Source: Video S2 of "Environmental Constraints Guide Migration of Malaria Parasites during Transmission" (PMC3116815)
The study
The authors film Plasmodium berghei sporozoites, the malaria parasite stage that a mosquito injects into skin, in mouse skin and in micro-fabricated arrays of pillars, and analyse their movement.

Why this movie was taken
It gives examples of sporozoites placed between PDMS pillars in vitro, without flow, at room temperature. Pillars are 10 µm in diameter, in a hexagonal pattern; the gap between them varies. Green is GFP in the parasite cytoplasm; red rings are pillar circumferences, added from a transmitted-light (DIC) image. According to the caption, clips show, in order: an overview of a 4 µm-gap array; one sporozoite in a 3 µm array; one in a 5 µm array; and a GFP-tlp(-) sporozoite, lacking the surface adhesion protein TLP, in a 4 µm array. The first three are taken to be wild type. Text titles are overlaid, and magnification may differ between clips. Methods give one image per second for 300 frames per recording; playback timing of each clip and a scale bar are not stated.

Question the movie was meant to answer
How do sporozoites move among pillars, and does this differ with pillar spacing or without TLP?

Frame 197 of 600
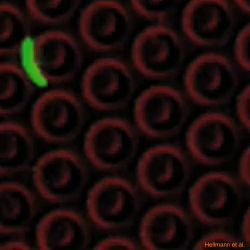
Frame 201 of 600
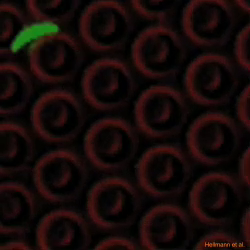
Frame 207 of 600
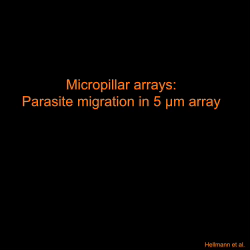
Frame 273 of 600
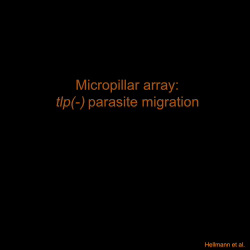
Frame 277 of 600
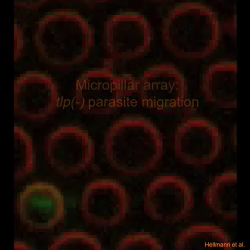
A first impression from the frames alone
Clockwise arcs seem to end with the sporozoite upright or out of focus, while counterclockwise orbits stay flat and persist. In the 3 µm clip, the cell slides clockwise over a pillar (about 126-130) and then becomes compact (131-154). It rounds another pillar clockwise and again becomes compact and blurred (158-171), then reappears flat and turning counterclockwise (172-201). The tlp(-) signal moves clockwise while blurred (279-324), becomes a compact spot (353), then turns counterclockwise as a thin body (372-469). Its later clockwise arc (485-497) ends with a bright end, an upward streak and loss from focus (502-534). The long orbits, including about eight turns in the overview, are all counterclockwise and flat. Sporozoites are known to turn mainly counterclockwise on flat supports. Inference: a wall can force the disfavoured sense, but chirality in the motor or adhesin layout then twists the body along the pillar until it regains the favoured roll. In both clips, counterclockwise-to-clockwise changes happen flat at a wall handover, while the return passes through an upright or defocused state. If so, walls would not simply override handedness: the two senses would differ in stability and in movement along depth.

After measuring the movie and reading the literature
Clockwise malaria parasites may leave the focal plane
Three of five flat clockwise slides round micro-pillars, all three in two of the three cells that made them, ended with the malaria parasite looking upright or out of focus, against one of six counterclockwise arcs, which is too few to show that turning direction matters.

The tests that this claim needs cannot be run here: there is no depth stack, no marker of body roll, and only a handful of cells. The count itself is weak: 3 of 5 completed flat clockwise arcs ended compact, against 1 of 6 counterclockwise arcs, in four cells (about p=0.24, by hand; arcs not independent and scored unblinded).

A sporozoite is a curved, chiral crescent that mainly circles counterclockwise on flat supports and moves along helices in 3D gels. The question is whether a pillar that forces it clockwise makes it unstable.

The described sequence is largely real in two cells. In the 3 µm array the cell passes in flat contact from a counterclockwise to a clockwise slide (125-130), then shortens from about 55 to 30 pixels. After a second clockwise slide (155-157) it is compact again, blurs over a pillar and reappears flat and counterclockwise. The tlp(-) cell makes about one and a half flat counterclockwise turns, slides a quarter turn clockwise, contracts to a bright spot and vanishes. The overview orbit makes 8.5 counterclockwise turns at nearly constant length.

Several measurements oppose the rule. The 5 µm cell makes two clockwise arcs at full length and returns to counterclockwise flat both times. The lower 4 µm cell shortens to about half length after a mostly counterclockwise arc. In the 3 µm clip the first compact phase is followed by renewed clockwise motion, whereas a corrective twist should have restored the favoured sense. It also re-extends during that phase. The first tlp(-) episode begins blurred. One of the three clockwise failures is in a mutant reported to detach and stop more often.

What is seen is shortening and loss of focus. Upright posture is inferred from outline; twisting is untested. The clips were chosen as examples, and many tlp(-) frames are repeats.

The best account is ordinary: an intrinsic counterclockwise preference lets matched orbits persist, while narrow gaps deflect, trap or lift cells after arcs of either sense (about 65%). A real difference in stability remains possible (about 20%).

In the parts that I read, the source paper scores circling, linear, meandering and stopping, not turning sense on pillars; Figures 4-6 and S3 were not viewed. The nearest opened paper, PMC12884444, gives the handedness but no pillar test. The key chirality paper could not be opened, so absence from print is not established. Scoring arcs by sense in the original recordings, with z-stacks, would settle it.

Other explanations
1) CW gliding at a wall is less stable because the chiral cell rolls out of plane (first reader). For: 3/3 CW against 0/3 CCW in two cells; sporozoites are chiral, mainly CCW on flat supports, with apparently right-handed helices in 3D. Against: 5 µm cell (0/2, flat returns), CW resumed after 131-154, lower 4 µm cell. About 20%; the twist along the pillar was not observed.
2) Local geometry: the 3 µm compact phases lie in gaps beside the same few pillars; tlp(-) pillars look unequal and carry debris near the second exit. Against: the 3 µm cell later glides flat through neighbouring gaps (180-186). Untested; overlaps with the best explanation. About 10% alone.
3) Weak adhesion in tlp(-): the paper reports more detachment and stops. Could explain 1 of the 3 CW failures, not the 2 wild-type ones.
4) Display or codec artefact: repeats exist but do not produce graded L54-to-L30 shortening. Under 5%.

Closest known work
Nearest opened: PMC12884444 (passages): sporozoites move mainly CCW on flat supports and along apparently right-handed helices in 3D; chirality probably cytoskeletal. Same: handedness and its link to 3D motion. Differs: no pillar or arc survival in the passages returned. Left as new: only the untested idea that wall-forced CW arcs end sooner by leaving the plane.
PMC8033522 (passages): helical paths in hydrogels; vertical movers quickly leave focus; chiral architecture suggested for robust 2D motility. No test by sense.
PMC3116815 (source, opened): pillar motion, not scored by sense in what I read.
PMC4116596 (Kudryashev 2012, structural basis for chirality): tried, not available, the most relevant unread lead. Pillar modelling by Battista and Schwarz and a later sporozoite chirality paper are recalled from memory only; searches did not return them.

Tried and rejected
Automated sense labelling from body bend and centroid motion is unreliable when the cell hardly moves (false W labels in the resting orbit cell, 20-23, and at 45 in the lower cell), so arcs were counted by eye, unblinded. The Fisher result of a check (p=0.09 for 2/4 against 0/8) used counts that omit the lower 4 µm cell's compaction and is withdrawn; the full count gives about 0.24. Early tlp(-) CW phase dropped because it begins out of focus. Small upper-left overview cell stays compact and gives no sense. Left overview cell becomes compact (22-23, 51-53) after ambiguous sense; not counted.

